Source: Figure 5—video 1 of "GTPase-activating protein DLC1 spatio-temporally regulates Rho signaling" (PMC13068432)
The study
The authors examine how DLC1, a protein that inactivates Rho, shapes Rho activity in cultured rat embryo fibroblasts (REF52), using biosensors and light-controlled Rho activation.

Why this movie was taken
It characterises their light tool and Rho sensor together in one cell. The REF52 cell stably expresses optoLARG (blue light recruits a Rho-activating domain to the plasma membrane), the rGBD Rho activity sensor (tdTomato) and Lifeact-miRFP, an F-actin marker. No DLC1 knockout is mentioned for this cell. Left panel: rGBD; right panel: Lifeact, same cell. Contrast appears inverted, so darker means more signal. Grey outlines mark the two stimulation regions, at the cell top and bottom. Pulses of equal intensity are given first at the top at high frequency, then at the bottom at lower frequency; outlines appearing and disappearing indicate pulse frequency. The clock runs from 0:00 to 24:50 min:sec, about 10 s per distinct frame. Scale bar 10 µm.

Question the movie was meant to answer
Do Rho sensor signal, F-actin and the cell edge change in the stimulated regions, when and where, and does pulse frequency matter?

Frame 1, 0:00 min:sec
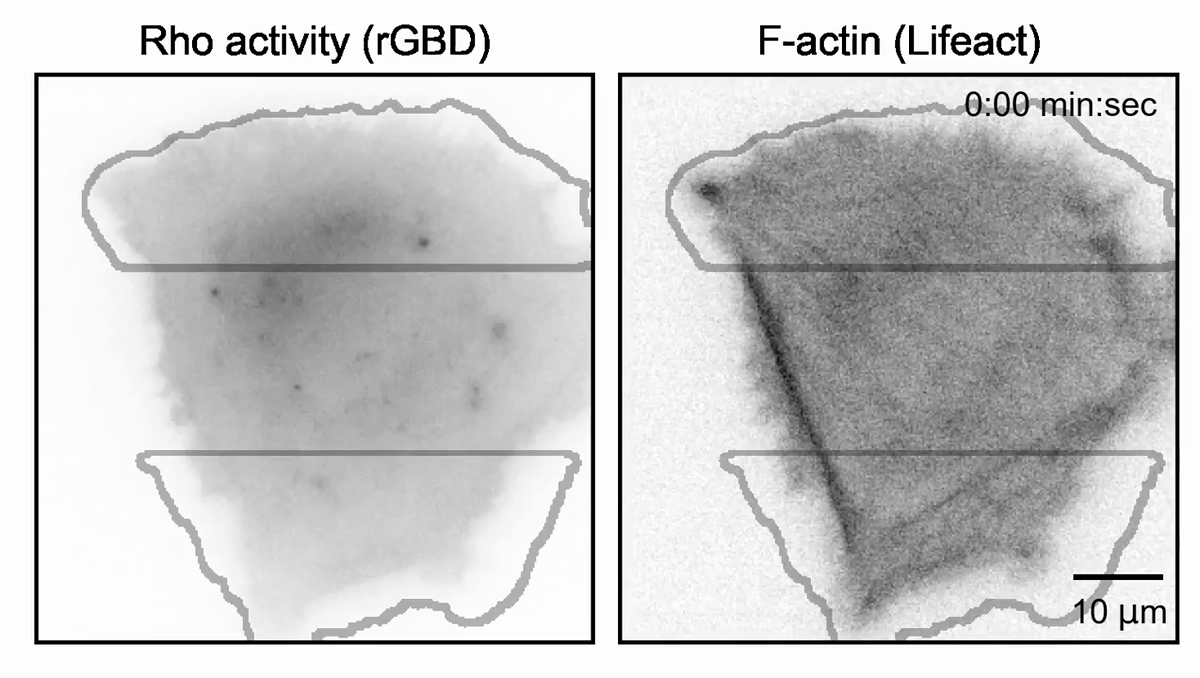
This fibroblast is probably close to its resting Rho balance: rGBD is diffuse, with no band of enrichment in either outlined region. The stronger signal around the cell centre probably reflects thicker cytoplasm holding unbound sensor, and the few puncta could be vesicles or sensor aggregates, so neither is good evidence of local Rho activation.

Rho works as a membrane switch. GEFs such as LARG load it with GTP, and GAPs such as DLC1 return it to the inactive state. rGBD binds Rho-GTP, so activation should draw the sensor from the cytosol to the membrane. In fibroblasts generally, active Rho drives formins to polymerise actin and ROCK to raise myosin II contractility, building stress fibres and pulling on adhesions.

Lifeact shows that this cell already carries some tension-bearing structure. One thick F-actin bundle runs along the left flank, a fainter oblique one crosses the lower right, and the rest is a weak, even meshwork. The dense actin spot at the upper left corner is probably an adhesion-associated anchor.

Light will recruit the LARG domain to the membrane, first at the top with frequent pulses, then at the bottom with sparser ones. This tests whether Rho, actin and the edge respond locally, and whether pulse frequency sets the size of the response.

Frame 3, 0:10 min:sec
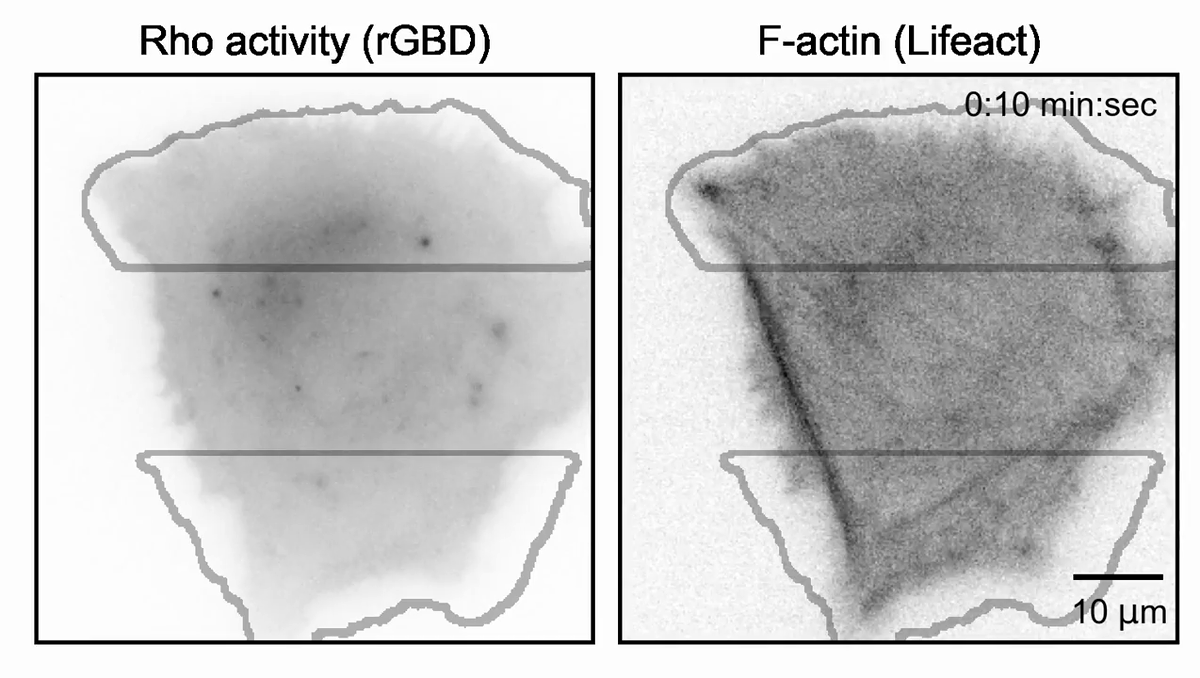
The fibroblast holds its resting state over these 10 seconds. rGBD stays diffuse, with no new enrichment in either target region, so there is no sign yet of a local rise in Rho-GTP. Most of the puncta keep their positions, and the signal around the cell centre is unchanged, which fits the earlier reading of thick cytoplasm and stable vesicles or aggregates rather than active Rho.

The F-actin architecture also persists: the left-flank bundle, the oblique bundle and the corner anchor all remain, and the cell edge neither retracts nor advances measurably. The bundles look slightly softer in places, but this is no more than a small focus or noise difference and is not evidence of remodelling. Adhesions and tension in the bundles are probably near balance.

Both outlines remain displayed, so they do not yet reveal a pulse pattern. This interval is therefore best used as a short baseline for the coming response.

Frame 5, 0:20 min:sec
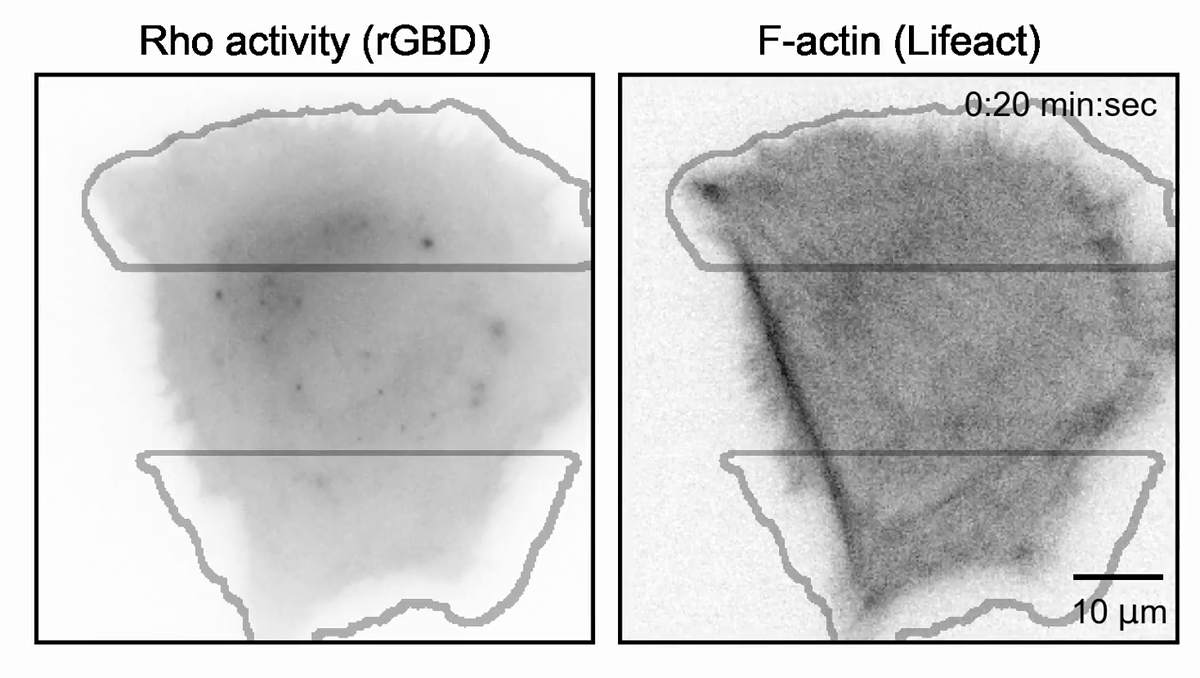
The fibroblast is still at baseline. rGBD shows no enrichment at the membrane in either target region, the cell edge holds its position, and the left-flank bundle, oblique bundle and corner anchor all persist. Formin-driven assembly, myosin pulling and adhesion resistance therefore probably remain close to balance.

The only difference in the sensor is among the puncta. The larger ones stay almost in place, while several fine ones are now easier to see across the cell centre, mostly between the two target regions. Their scattered distribution does not match a local Rho response. They are probably small vesicles or aggregates moving into the imaged plane; the actin bundles do not sharpen with them, so a shift of focus for the whole cell is not needed to explain it.

Both outlines have stayed on for three frames without a response, so they probably mark the planned regions here rather than individual light pulses.

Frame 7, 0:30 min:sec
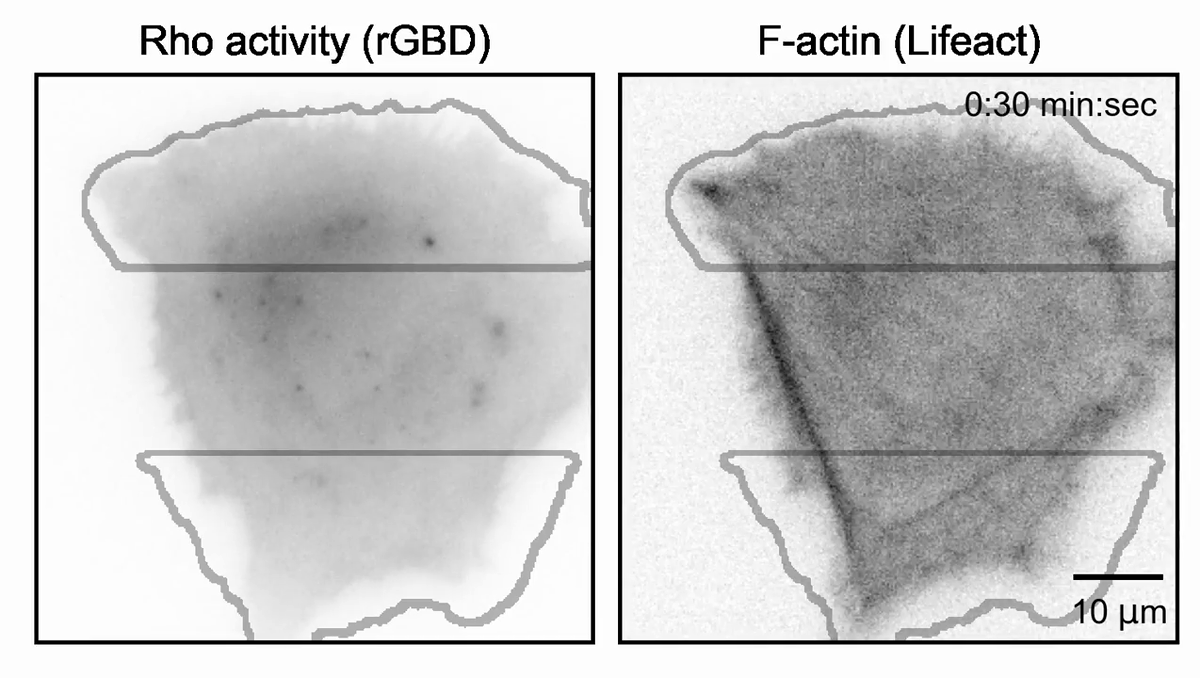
The fibroblast remains at baseline. rGBD shows no new enrichment in either target region, the edge stays in place, and the left-flank bundle, oblique bundle and corner anchor all persist. Slight differences in how crisp the bundles look are within frame-to-frame noise, so they do not indicate new actin assembly or contraction.

Several of the fine sensor puncta that stood out at 0:20 between the target regions have faded again, while the larger ones stay almost in place. This reversal supports small vesicles or aggregates moving through focus, and argues against a developing Rho signal.

In other optogenetic RhoGEF systems, membrane recruitment takes seconds and Rho sensors usually respond within tens of seconds. Thirty seconds without a response, with both outlines still displayed, therefore suggests that effective stimulation has not yet begun, although a small or delayed response cannot be ruled out.

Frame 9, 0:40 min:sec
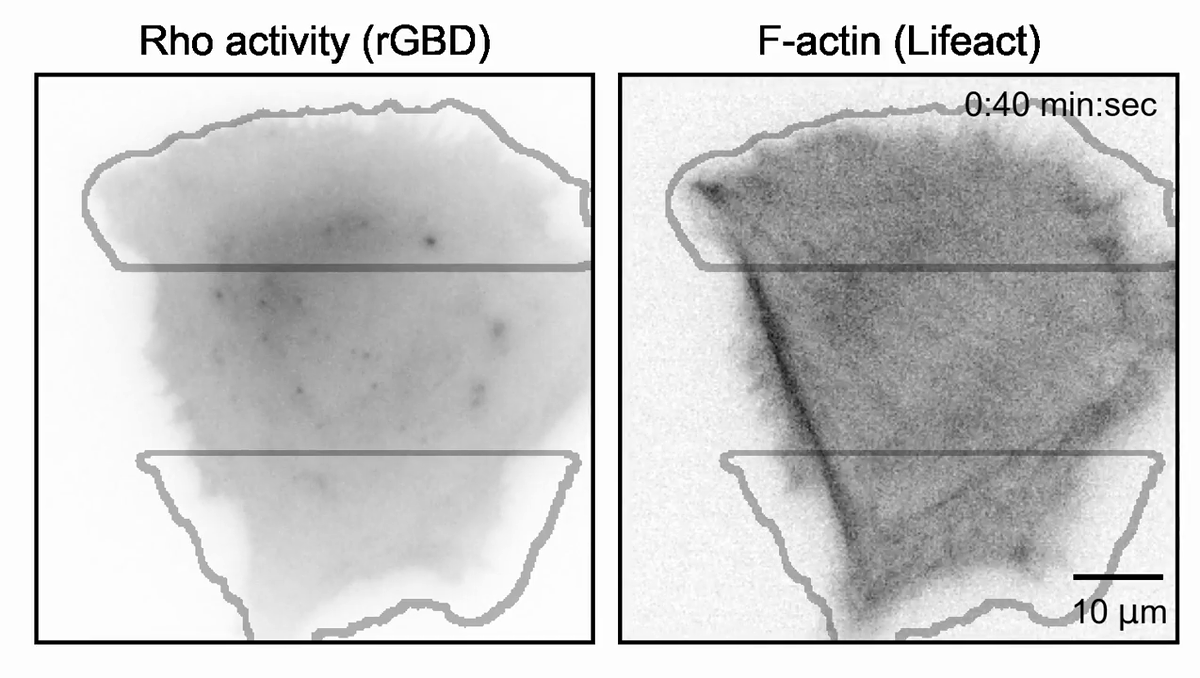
The fibroblast remains at baseline. rGBD is still diffuse, with no enrichment in either target region, so there is no evidence that Rho-GTP has risen at the membrane. The larger puncta keep their positions, which again fits vesicles or aggregates.

Lifeact shows the same tension-bearing framework: the left-flank bundle, the oblique bundle and the strand joining the flank bundle to the corner anchor all keep their places, and none has clearly thickened or sharpened since the start. There is therefore no sign of new actin assembly or myosin-driven tightening.

The fringe of cytoplasm outside the left-flank bundle persists and may be shifting slightly, but it lies mostly between the target regions and does not change enough to count as protrusion or retraction. Adhesions are probably still balancing bundle tension, and this frame extends the pre-response reference to 40 seconds.

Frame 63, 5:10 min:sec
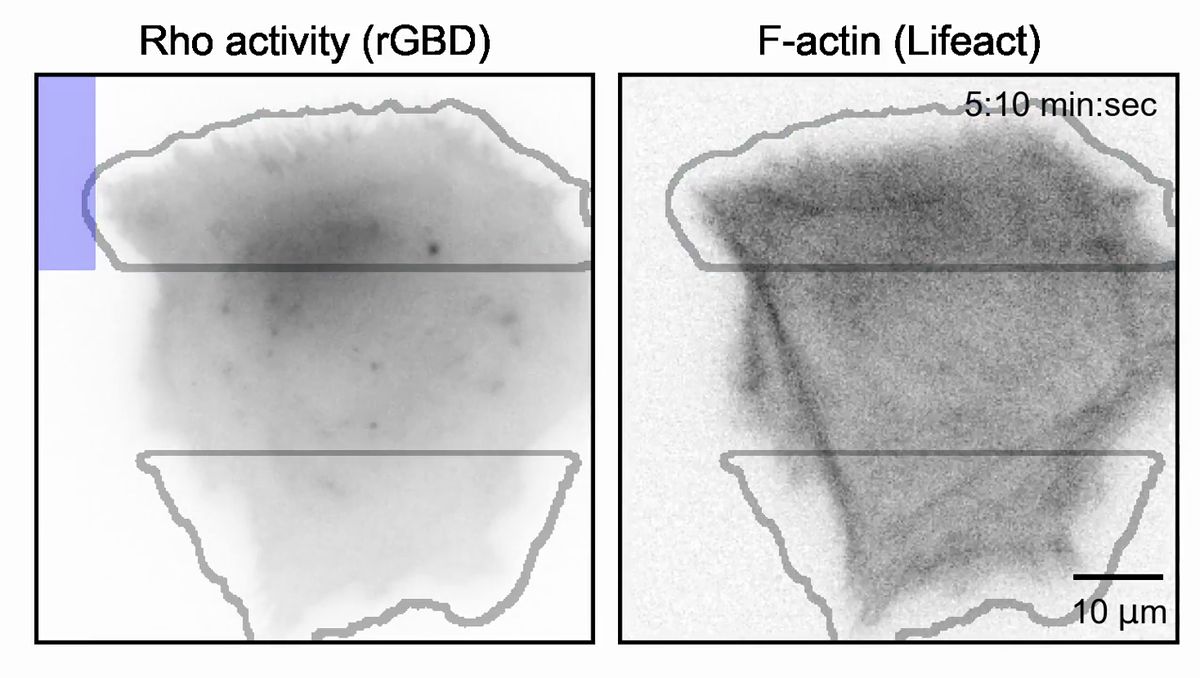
The stimulated end of the fibroblast now shows a local Rho response. Pulses began there at 3:20, and within about 20 s rGBD started to climb; it is now roughly 20% above rest, strongest toward the cell centre, with short streaks near the margin. The lower cell dims over the same period, by over a quarter, while the whole-cell signal stays nearly constant. Recruited LARG is probably loading Rho with GTP and drawing sensor out of a shared pool, so bleaching does not explain the paling. Thicker cytoplasm could still add to the central peak.

Pulses arrive every 20 s and rGBD keeps climbing without a dip between them, so Rho-GTP probably does not reset before the next pulse.

F-actin has also increased there, a faint transverse bundle has formed, the corner anchor has faded and the upper edge has drawn back by about 1–3 µm. Formin-driven assembly plus ROCK–myosin pulling probably explain this coupling, though myosin is not imaged.

Outside the target, the left-flank and oblique bundles are weaker and a short strand lies beside the flank bundle. These changes were under way by about 2–3 minutes, before any light, so spontaneous remodelling started them; contraction may have added to them since.

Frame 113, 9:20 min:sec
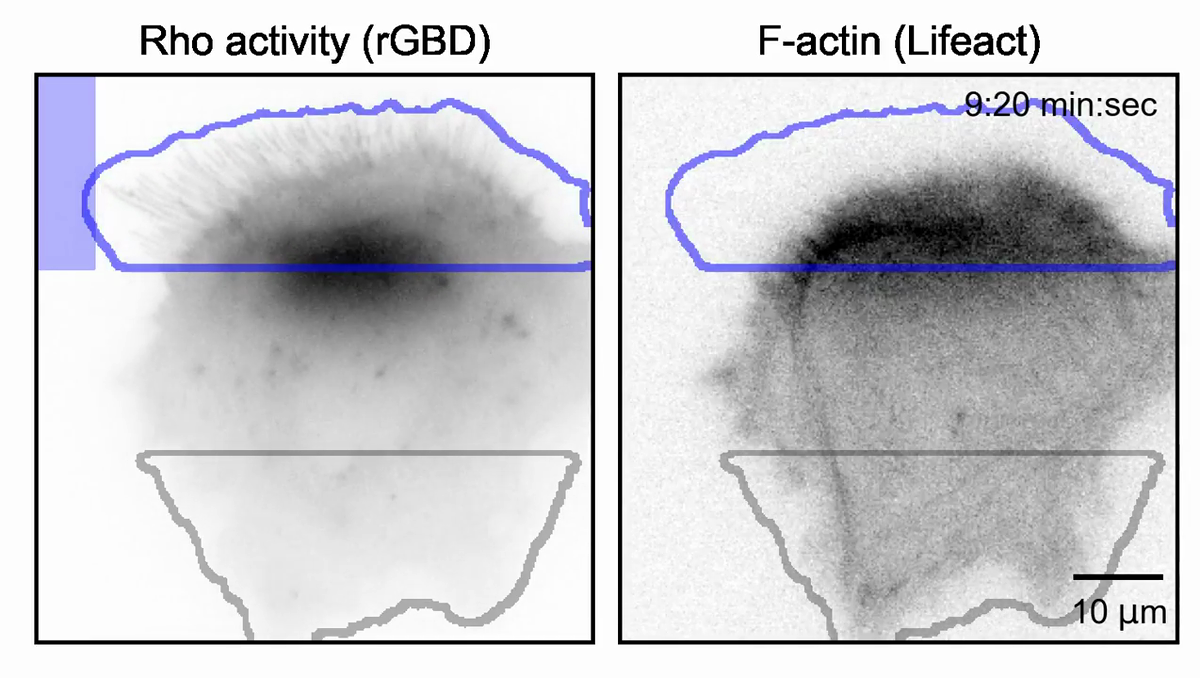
The stimulated end of the fibroblast has shifted from modest pulling to strong contraction. Its upper margin has withdrawn, by roughly 10 µm at the left corner, leaving fine radial strands in rGBD that are probably retraction fibres still held at old adhesions. F-actin has condensed into a dense arc behind the new edge, fitting sustained Rho-GTP driving formin assembly and ROCK–myosin compaction.

rGBD now peaks sharply near the cell centre, about 50% above rest and straddling the target's inner boundary. Its densest zone does not match the actin arc, so local Rho activation probably combines with thickened cytoplasm. The sensor has nearly levelled off over the last minute, with no dip between the 20 s pulses, whereas the edge is still withdrawing at about 0.6–1.3 µm per minute. Rho activation may be near steady state, or sensor limited, while contraction is still winning against resistance.

The left-flank bundle is fainter and bent at its upper end, probably from lost anchorage, and the oblique bundle is barely traceable. Lower-end rGBD has dropped to a little over half its resting level as sensor collects at the top, yet the lower end has spread slightly, and a small spiky extension has appeared on the unstimulated left flank.

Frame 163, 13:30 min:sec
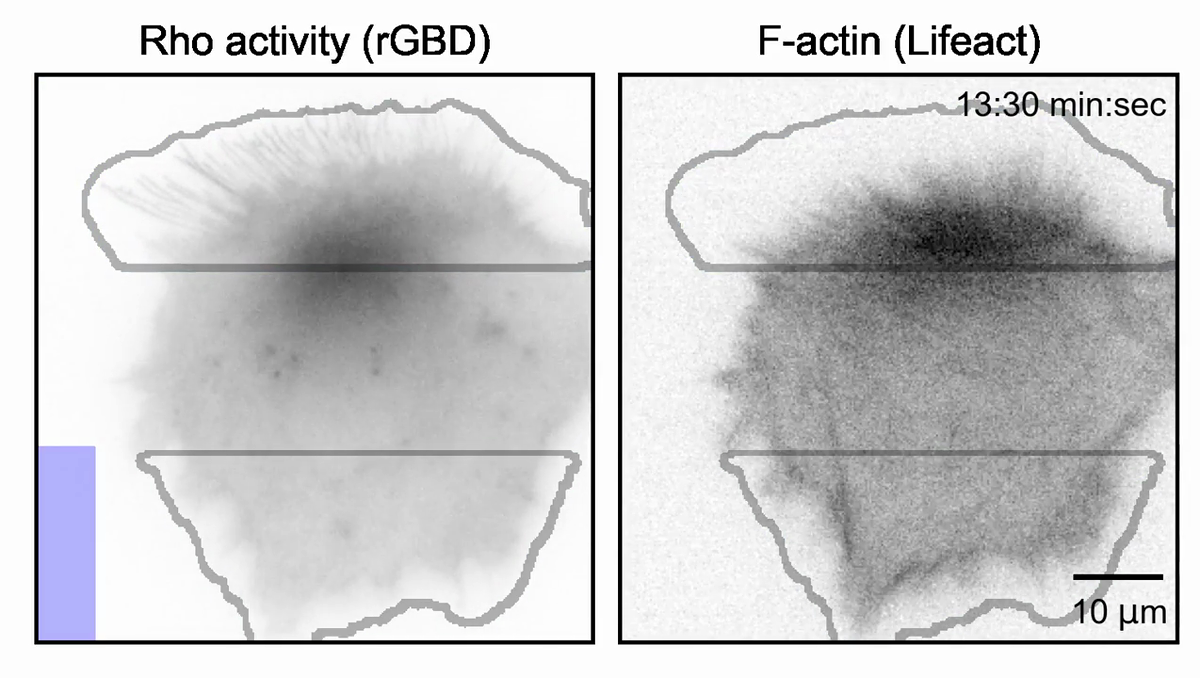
The fibroblast is relaxing at its formerly stimulated end while light now drives the opposite end. Top pulses stopped at 10:00, yet the upper edge kept withdrawing until about 12:00–12:20, when central rGBD had lost about half its excess; only then did it turn and begin to re-spread. The sensor peak is now broad and close to its resting level, fitting GAPs returning Rho to its inactive state over a few minutes. The F-actin arc has loosened into a diffuse central patch with a frayed margin, suggesting that bundles are disassembling more slowly than the sensor falls. Retraction fibres remain.

Lower pulses have come every 90 s since 10:10, at 10:10, 11:40 and 13:10. Lower-end rGBD has climbed from just over half to nearly 90% of its resting level, and actin lines the concave edge more strongly. However, rGBD has risen between the targets too, so sensor released from the top probably supplies much of this gain, and it is not yet clear evidence of raised Rho-GTP.

The lower end has barely contracted so far. Its right lobe spread a little further until about 12:10 and has since drawn back by only 1–2 µm, while the right flank remains spread.

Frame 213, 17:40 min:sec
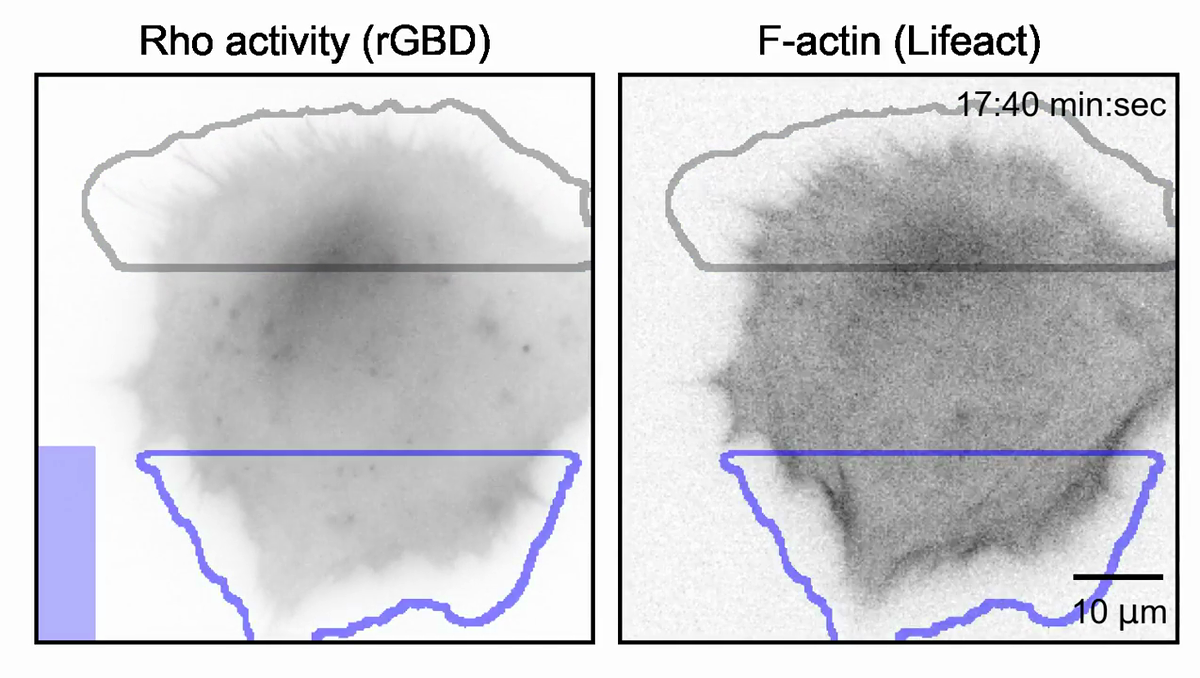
The fibroblast has partly reversed its first contraction and is building tension at the end now being stimulated. At the upper end, the dense F-actin patch has dispersed and the margin has regained roughly 35–45% of the lost area, advancing into the retraction-fibre zone. With Rho drive gone, GAP inactivation and lower myosin tension probably allowed bundles to disassemble and the edge to re-spread, perhaps along the old fibres. The remaining rGBD peak is below its level before stimulation and Lifeact keeps a faint patch nearby, so thick cytoplasm now explains it better than lingering Rho-GTP.

At the lower end, F-actin has condensed into bundles along both flanks and the concave margin, the tip has drawn in by about 3 µm and the concave edge by 1–2 µm. rGBD there is about 10% above rest and highest near the right margin, a weaker rise than the upper end's. It climbs in steps: after the 14:40 and 16:10 pulses it rises for about a minute, then levels off until the next, while the upper peak falls in matching steps. Each pulse therefore probably activates Rho locally and pulls in shared sensor. The 90 s spacing gives fewer inputs, although this end's anchored, arc-like edges may also resist collapse.

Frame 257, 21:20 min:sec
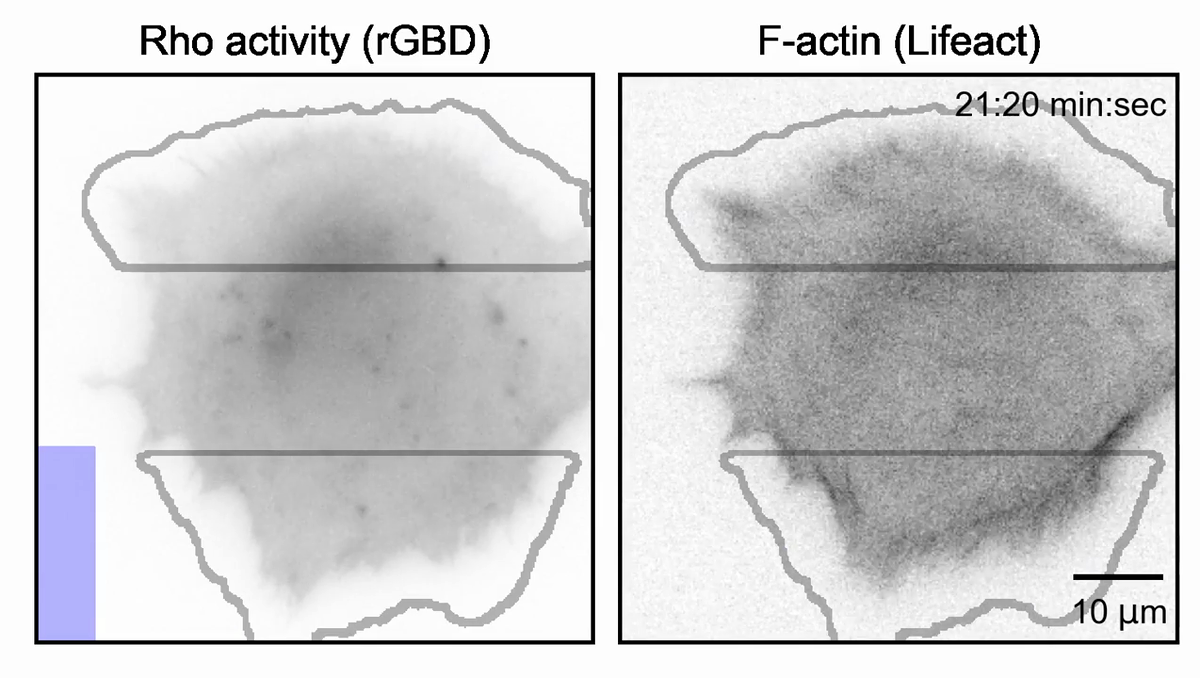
The fibroblast is now re-establishing spread architecture at its relaxed upper end, while the lower end stays under modest tension. The upper margin has regained roughly 50–60% of the area it lost, and F-actin has gathered again at the upper left corner since about 19:00, near the lost anchor. This may mark renewed adhesion, although adhesions are not labelled. The central rGBD peak, now about a quarter below its resting level, and the actin patch have faded further, consistent with low Rho drive and a flattening cell.

At the lower end, the sharp actin line along the concave margin has become a broader band with short spikes toward the edge. The left-flank bundle is weaker, the right one persists, and the tip has drawn in by a further 2–3 µm. Actin is therefore remodelling without collapse.

rGBD stays about 10% above rest at the lower end but hardly rises after the 19:10 and 20:40 pulses, unlike the steps that followed earlier ones. The upper end may have little sensor left to release, the lower response may have saturated or adapted, or cytosolic sensor may hide a small membrane response.

